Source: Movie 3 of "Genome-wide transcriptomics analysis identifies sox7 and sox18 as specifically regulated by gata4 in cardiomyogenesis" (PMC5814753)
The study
The authors cut animal caps, a pluripotent stem-cell-like tissue, from Xenopus laevis embryos injected at the one-cell stage with a small amount of Activin βB mRNA (50 fg per embryo). They culture these explants as an assay for heart muscle differentiation, and use morpholinos (MOs) to knock down gata or sox genes.

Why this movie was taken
It is the no-morpholino condition of the sox7 and sox18 knockdown experiment: Activin mRNA only, no sox7 or sox18 MO. Other movies in the set show uninjected, control-MO and sox-MO explants. Several explants lie together in one field, filmed live when sibling embryos had reached stage 45. This is an ordinary colour view, apparently through a stereomicroscope; no fluorescent marker is shown. Single panel, no labels, clock or scale bar; frame interval and real duration are not given. The file was matched by its listed caption; nothing in the frames names the condition.

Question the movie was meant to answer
What shape are Activin-injected explants without morpholino at this stage, and do they show any movement of their own, and if so of what kind?

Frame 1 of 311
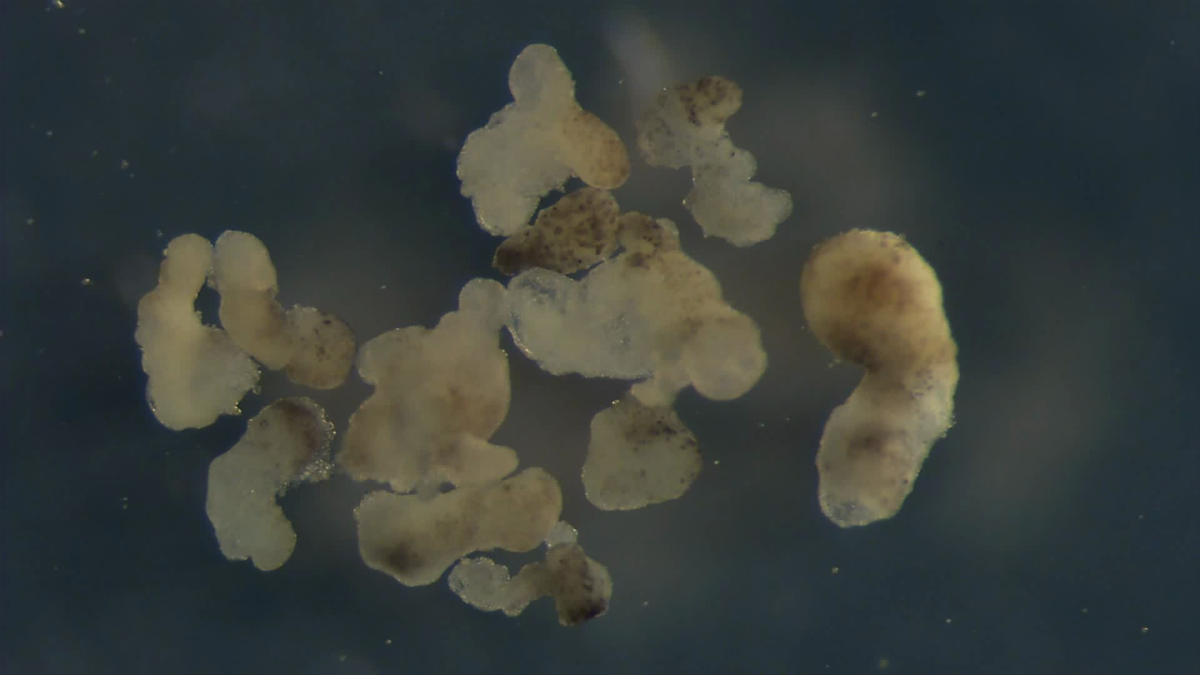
These explants are animal caps, pluripotent blastula tissue that, cultured alone, normally rounds up into ciliated epidermis. Here they carry Activin βB, a TGF-β ligand that in other work signals through Smad2 to switch on mesoderm and endoderm genes according to dose. Some induced cells can then become cardiomyocytes, with GATA and SoxF factors acting on the way. With no morpholino, this is the reference for what the tissue does when sox7 and sox18 are intact.

By sibling stage 45, about a dozen explants are no longer simple spheres. Many are elongated, bent or pinched into lobes, and the large isolated one has a bulbous end joined to a narrower, curved arm. Such shapes fit earlier convergent extension of induced mesoderm, though some lobes may come from explants fusing or swelling. Pale, translucent regions lie beside patches of dark pigment, either maternal pigment kept by ectoderm or later pigment cells, so the tissue is probably mixed; none of this identifies heart muscle.

A still frame cannot show movement. The test is whether any region contracts rhythmically and locally, as cardiac muscle would, rather than twitching irregularly like skeletal muscle or gliding and turning whole, as cilia would drive it.

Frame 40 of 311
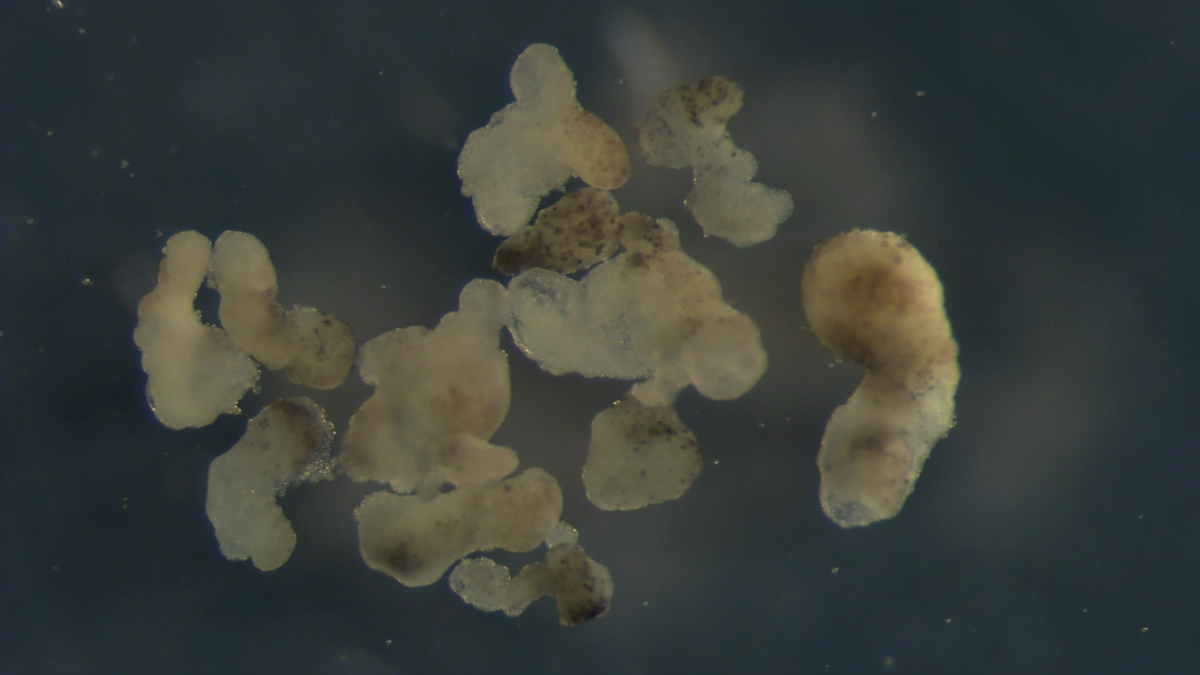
Several explants already move locally, each by itself, which is what small groups of muscle cells pulling on softer tissue would produce. In the touching pair at the edge of the group, the inner explant's tip starts displaced, swings back in the first few frames, then swings quickly away from its partner from about frame 32 and is still held there at frame 40. The outer explant's arm meanwhile moves slowly away from its broad body, as relaxing tissue would. At the bottom of the group, the pigmented end of the small explant is pulled toward the explant above it at about frame 10, held for some 15 frames and released. The upper explant with a speckled end makes one slow rocking pull and the topmost explant a smaller one, while the bridge between the large knobbed explant and its rounded neighbour tugs near the start and again near frame 32.

The explants do not jerk together, so a jolt to the dish or bath is an unlikely cause. One or two movements per site cannot yet tell a heart-like rhythm from twitching. The large isolated explant does not pulse; it slides slightly sideways without changing shape, as cilia or gentle flow might carry it.

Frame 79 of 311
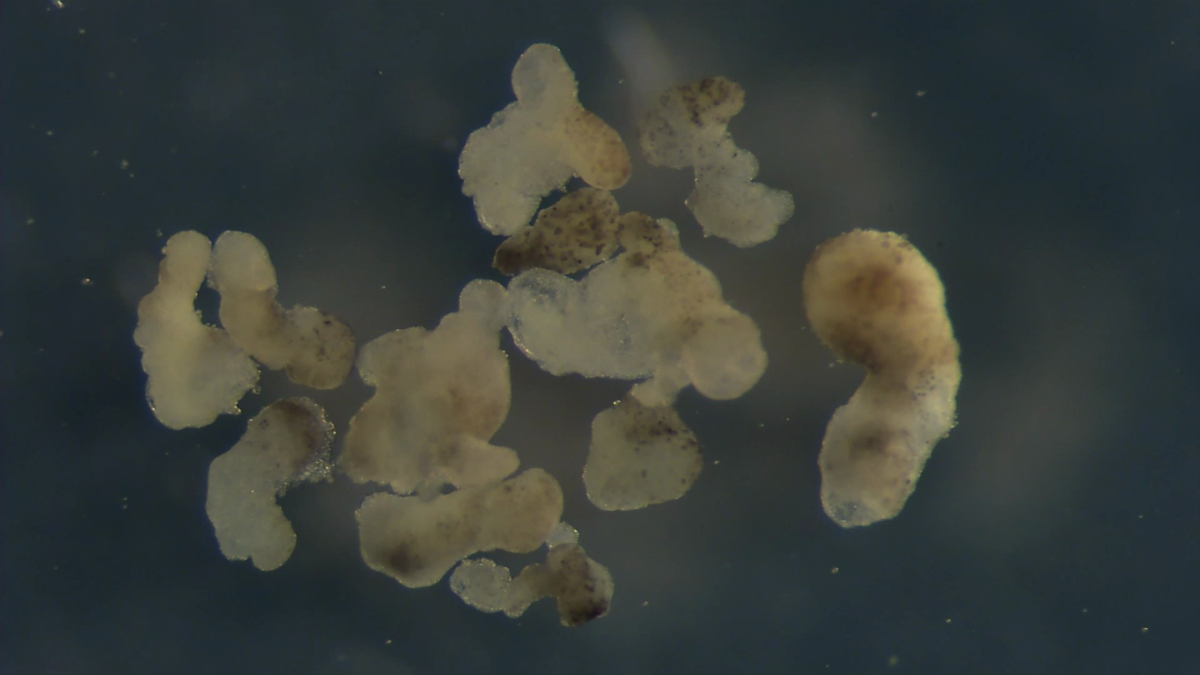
The outer explant of the touching pair contracts once. From about frame 42 its narrow arm is drawn toward the broad body within six or seven frames, and the explant shortens by about 1% between arm tip and far end. The arm then goes back slowly and is fully out again by about frame 79. A fast pull with slow recovery to the same shape fits muscle working against elastic tissue, and ciliary beating would not produce it.

The inner explant also generates force: its tip swings back early in the interval and swings away from the arm again from about frame 69, some 36 frames after its last swing. The two explants touch yet pull at different moments, so each probably has its own pacemaker cells.

The topmost explant pulls again near frame 50, and the bridge beside the knobbed explant near frame 60. Repetition at the same sites begins to favour a heart-like rhythm over irregular skeletal twitching. The small bottom explant and the speckled upper one rest throughout, so quiescence in a short stretch does not mean that muscle is absent. The isolated explant keeps sliding slowly without pulsing.

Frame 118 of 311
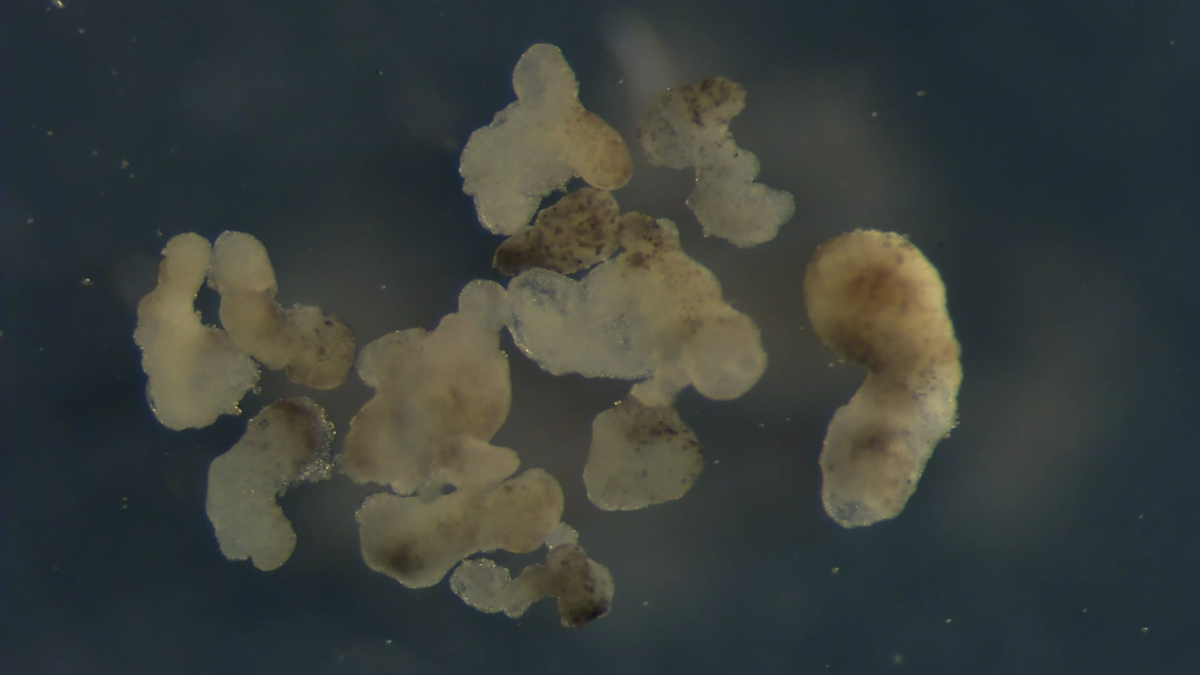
The outer explant contracts again, starting at about frame 95, some 53 frames after its previous pull. The arm once more comes in within about seven frames and then starts a slow return that is still under way at frame 118. The same place, direction and time course recur, as expected of a beating muscle patch. Its partner's tip swings away at about frame 105, again about 36 frames after its last swing, so two different rhythms run side by side in touching tissue.

Two explants that had been quiet pulse again. The pigmented end of the bottom explant is pulled in from about frame 100 to 115 and let go, and the speckled upper explant rocks from about frame 93, its pigmented end drawn toward its pale end. Each event copies that explant's first one about 90 frames earlier, so these look like slow beats with long rests. The topmost explant pulls near frames 81 and 114, and the bridge by the knobbed explant near frames 88 and 117.

Regular, local, stereotyped pulls at different rates fit cardiac muscle better than skeletal twitching. Shape alone does not identify the cells, and the isolated explant still only slides.

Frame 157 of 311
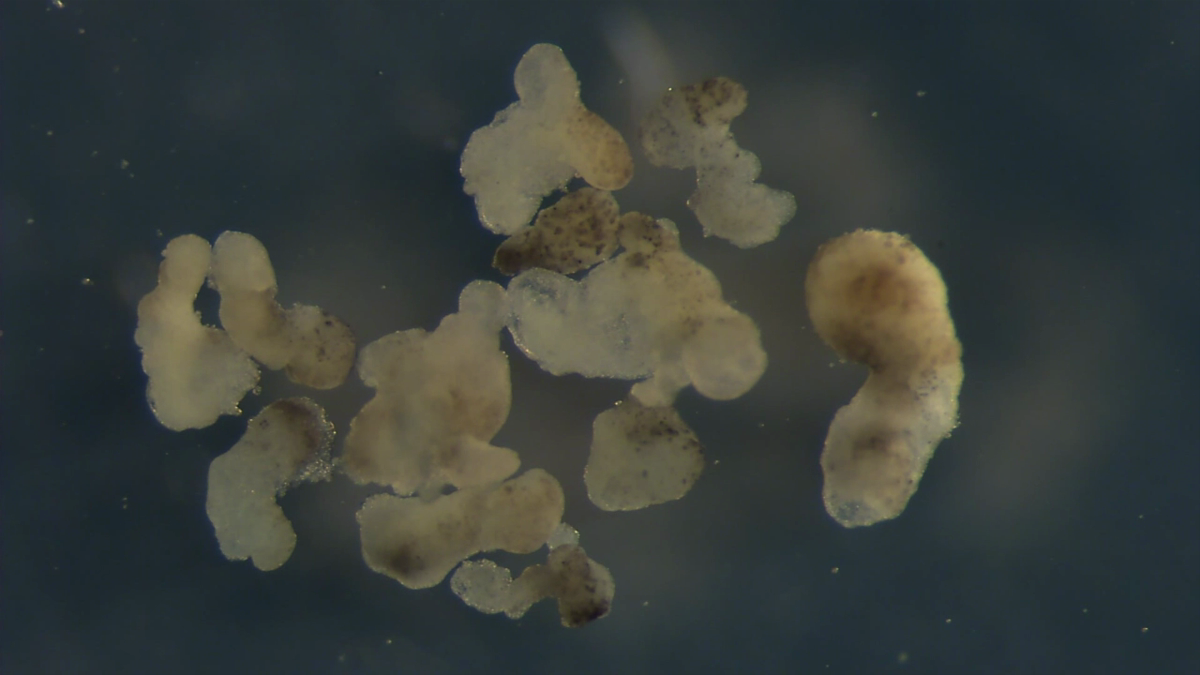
The outer explant finishes relaxing and then contracts for the third time, from about frame 148. Its arm moves slowly outward for most of the interval, then comes in toward the broad body within six or seven frames. The spacing is again about 53 frames, so this is now a steady rhythm. The long outward phase is the slow relaxation or refilling of stretched tissue between pulls, not a resting explant.

The partner's tip swings away at about frame 142, keeping its shorter interval of about 36 frames. It happens to pull just before the outer explant here, whereas in the previous interval it pulled after it. That changing order shows that the contact between them does not lock their pacemakers together, although each swing of the tip nudges the adjoining arm sideways.

The topmost explant pulls near frame 145, and the bridge beside the knobbed explant tugs near frame 118 and again near 149. The bottom explant and the speckled upper one are in their long rests. Sustained independent rhythms make bath movement an unlikely cause and support beating heart muscle, although only a cardiac marker could prove it.

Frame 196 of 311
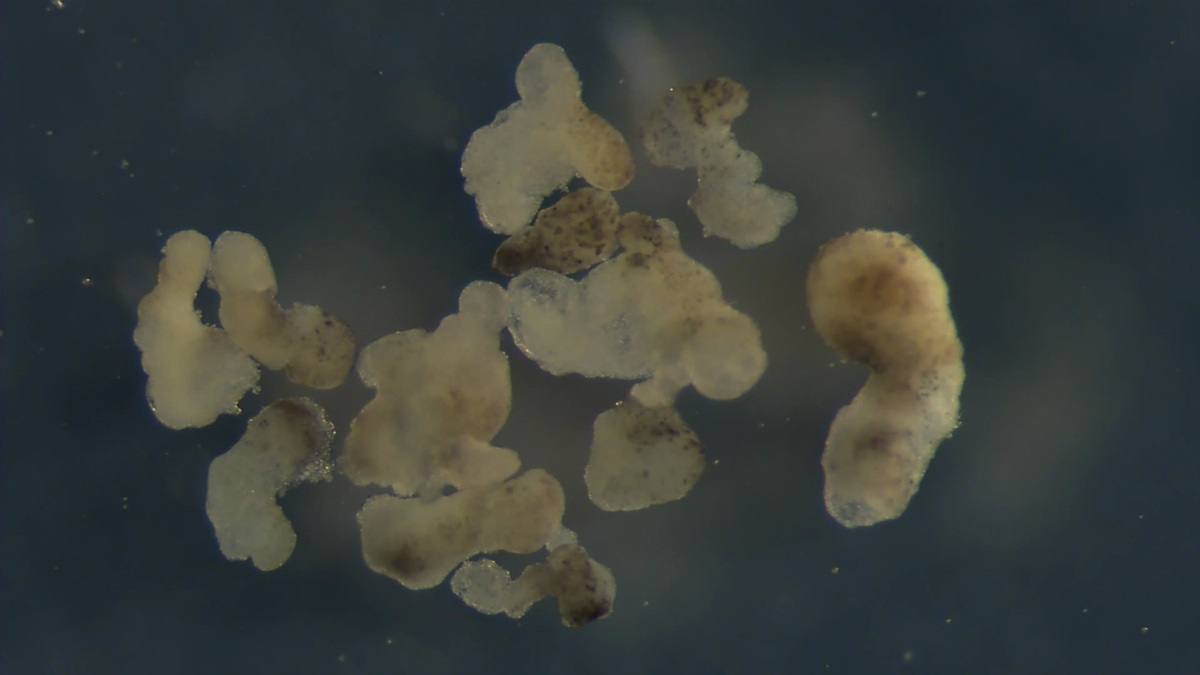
The outer explant relaxes throughout this interval: its arm moves steadily away from the broad body and reaches full extension near the end, with no new pull. Every frame of the return can be followed, so no faster beat is hidden inside it. Contraction takes a small part of the cycle and recovery most of it.

Other explants beat meanwhile. The partner's tip swings away at about frame 178, on its usual interval, and at nearly the same time the topmost explant and the bridge beside the knobbed one pull too. They pulled at different times from one another earlier, so this coincidence is what unrelated rhythms produce when they briefly fall into step. The speckled upper explant makes its third slow rocking pull from about frame 171, and the bottom explant's pigmented end begins its third pull at about frame 188 and is still held at frame 196.

Visible contractility is therefore spread over at least six explants, and even the slowest ones repeat the same movement each time. The isolated explant shows no beat of its own and continues its slow slide.

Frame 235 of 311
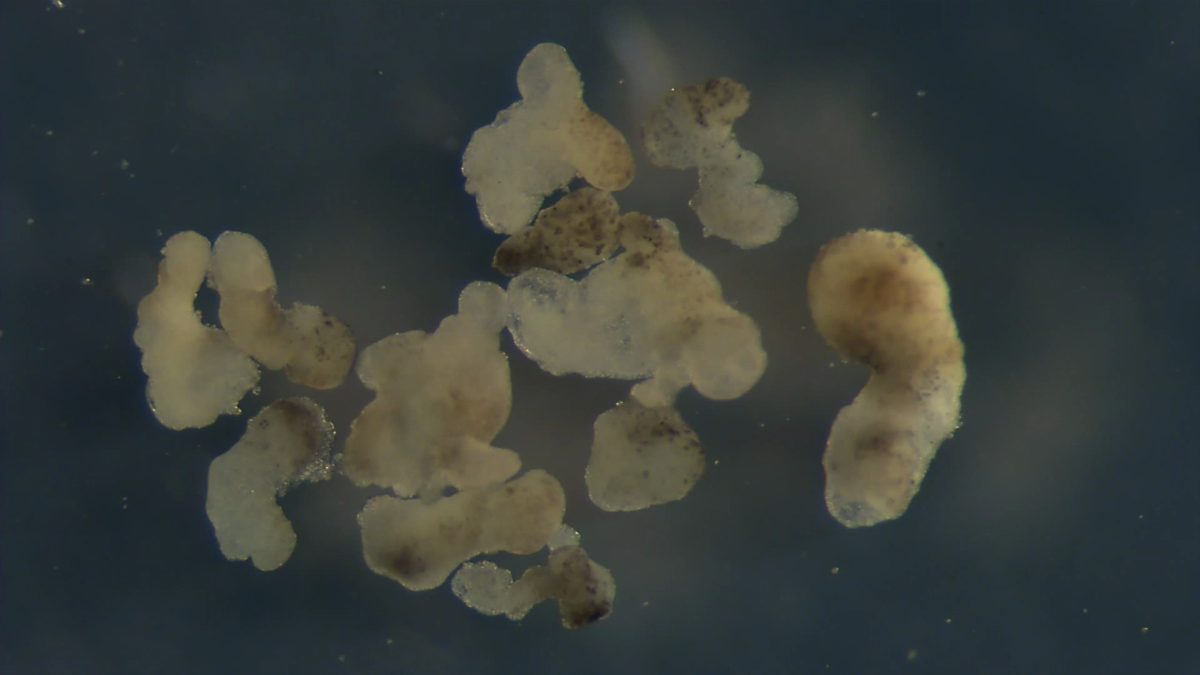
The outer explant contracts for the fourth time, from about frame 202, its arm coming in toward the broad body over about seven frames and then slowly going out again until the interval ends. The partner follows at about frame 213 with its own swing. Both act on schedule, at intervals near 53 and 36 frames.

The bottom explant lets go of its third pull at about frame 201, after holding it for roughly 13 frames. Such a long hold, followed by a long rest, differs from the sharp pull and slow return of the outer explant, so the muscle or the load it works against probably differs between explants. The topmost explant pulls near frame 207, and the bridge by the knobbed explant near frame 207 and again at the end.

The loose cells clinging to the bent explant stay attached but shift to and fro unevenly. Neighbouring explants tugging on them or ciliary currents could do that, and nothing here separates the two. Specks lying near the pair hold their places, so moving fluid is a poor explanation for the regular pulls.

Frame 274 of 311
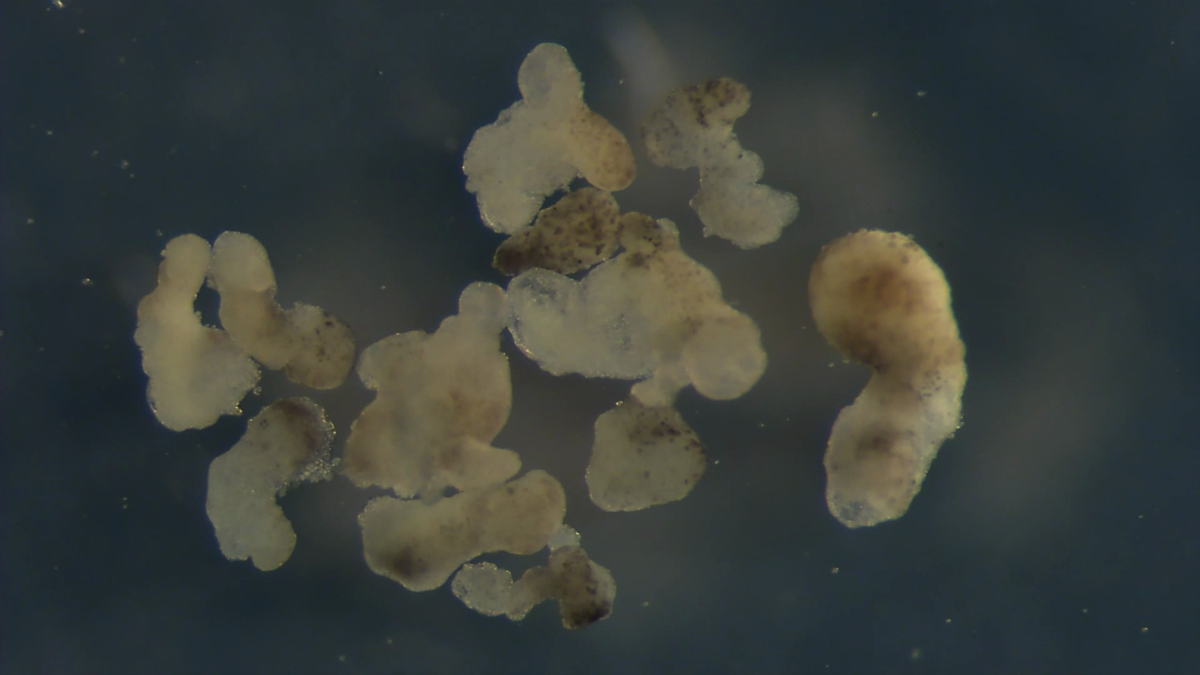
The outer explant contracts for the fifth time, from about frame 255, and starts its slow relaxation before the interval ends. Its spacing has stayed within a frame or two of 53, as regular as a pacemaker would make it. The partner's tip swings away slightly earlier, at about frame 250, also on its own schedule, and the gap between the touching parts opens briefly.

The speckled upper explant makes its fourth slow rocking pull, from about frame 248 to 265. The topmost explant pulls near frames 240 and 270, and the bridge by the knobbed explant near frames 236 and 265. Each keeps its own rate, so the explants are not being driven by one common disturbance.

The bottom explant stays still in this interval, as it did between its earlier pulls. The isolated explant shows no pulse and keeps sliding the same slow way without bending or shortening. If it contains heart muscle, that muscle is too weak, too deep or too inactive to deform the surface.

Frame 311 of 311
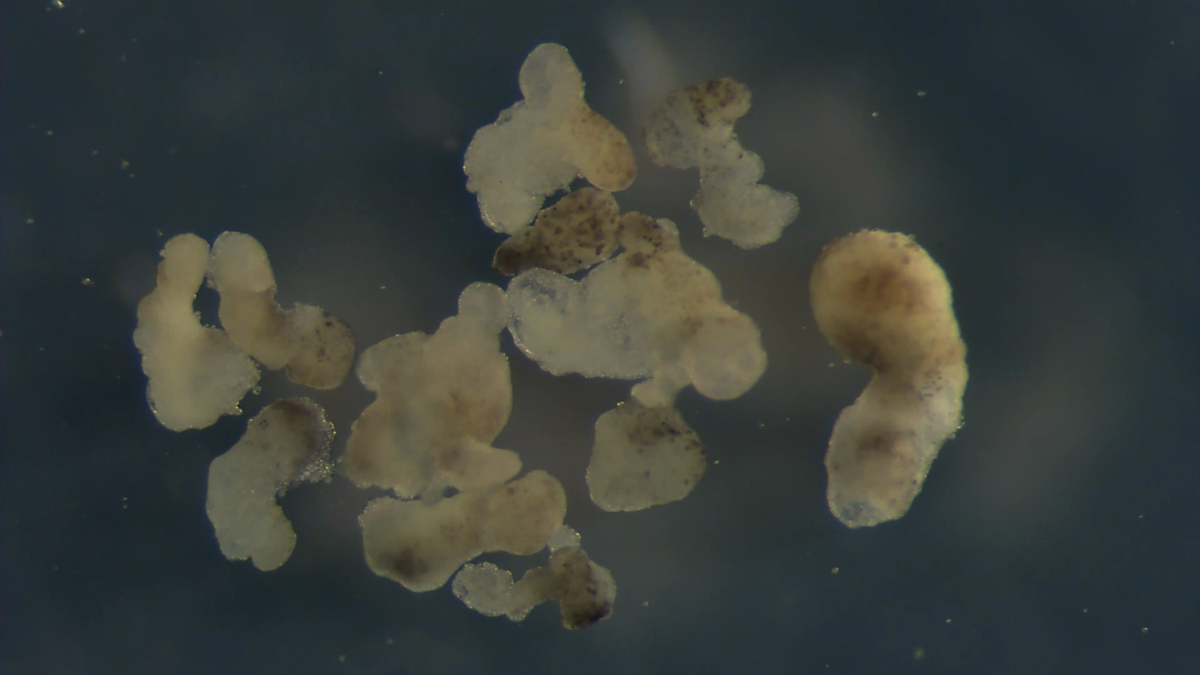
The outer explant relaxes and begins a sixth contraction at about frame 309, just as the movie ends. Its partner's tip swings away at about frame 286, the topmost explant pulls near frame 303 and the bridge beside the knobbed explant near frame 300, all close to their established intervals. The beating is therefore sustained to the end in several explants at once, without running down.

The bottom explant is the exception. Its first three pulls came about 88 frames apart, so a fourth was due around frames 275 to 290, but its pigmented end stays still. It may have skipped a beat or stopped; a slow, irregular pacemaker, failed conduction or damaged tissue could explain this, and the movie cannot choose between them. The speckled upper explant is in its normal long rest.

The explants end with the lobed or bent shapes they had at the start. The beating deforms them by only a few percent and always reversibly, so it does not remodel them. Rhythmic, local and independent contraction is what cardiac muscle would produce; the absence of beating in the isolated explant does not show that it lacks heart muscle, for which a marker would be needed.

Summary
Animal cap cells are pluripotent. In other work, Activin/Nodal signalling turns on mesoderm and endoderm genes by dose; high levels induce heart muscle, whereas a lower level induces skeletal but not cardiac muscle (PMC13312917). Here most explants are lobed, bent or elongated at frame 1, consistent with earlier morphogenesis, and keep those shapes to frame 311.

At least six explants move rhythmically at their own sites. In the touching pair, the outer explant draws its arm toward its broad body within about seven frames, then relaxes over the next 45. Pulls start near frames 42, 95, 148, 202, 255 and 309. Its partner's tip swings away about every 36 frames. The topmost explant pulls about every 31, and the bridge beside the large knobbed explant about every 30. The speckled upper explant rocks about every 80, and the small bottom explant pulls near frames 10, 101 and 188, then stops. The movements are small: the outer arm's tip travels about a twelfth of the arm's width, and the explant shortens by about 1%.

The isolated explant and several others also creep slowly the same way, without changing shape, on top of any beating.

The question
The movie answers this. Shape: the explants are lobed, bent or elongated, many with narrow arms or knobs (frames 1 to 311). Movement: several contract locally, regularly and reversibly, each at its own rate, which fits beating heart muscle. Whole-explant twitching is not seen. In the companion movie of uninjected explants, the tissue stays rounded and glides and turns as whole pieces, so the local beating goes with Activin. The control-MO companion beats in the same local way, and the sox7 plus sox18 MO companion moves much less. The frame interval is not given, so beats per minute cannot be stated, and no marker here identifies cardiomyocytes.

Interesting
First, the touching pair keep different rhythms, near 53 and 36 frames, and the order of their pulls changes from cycle to cycle, although each swing of the partner also nudges the arm. Contact therefore seems to couple them mechanically but not electrically. I am confident of the rhythms and less so of the cause. Calcium imaging across the contact would test it.

Second, beating does not follow size. The large isolated explant shows no beat, whereas the small bottom one pulls three times, holds each pull for about 15 frames and then misses its expected fourth. Explants may have received different effective Activin doses, made different mixtures of muscle, or had weak pacemakers. Longer filming, then staining the same explants for cardiac troponin and a skeletal muscle marker, would separate these.

Third, the isolated explant creeps by about 6% of its width and the two uppermost ones by a similar distance, while most specks on the dish stay put; a loose speck below the group drifts the same way and about four times farther. Ciliated epidermis left on these explants could drive this, as it probably drives the gliding of the uninjected ones, but gentle bath flow may suffice. Beads tracked around fixed and live explants, with acetylated tubulin staining, would decide.

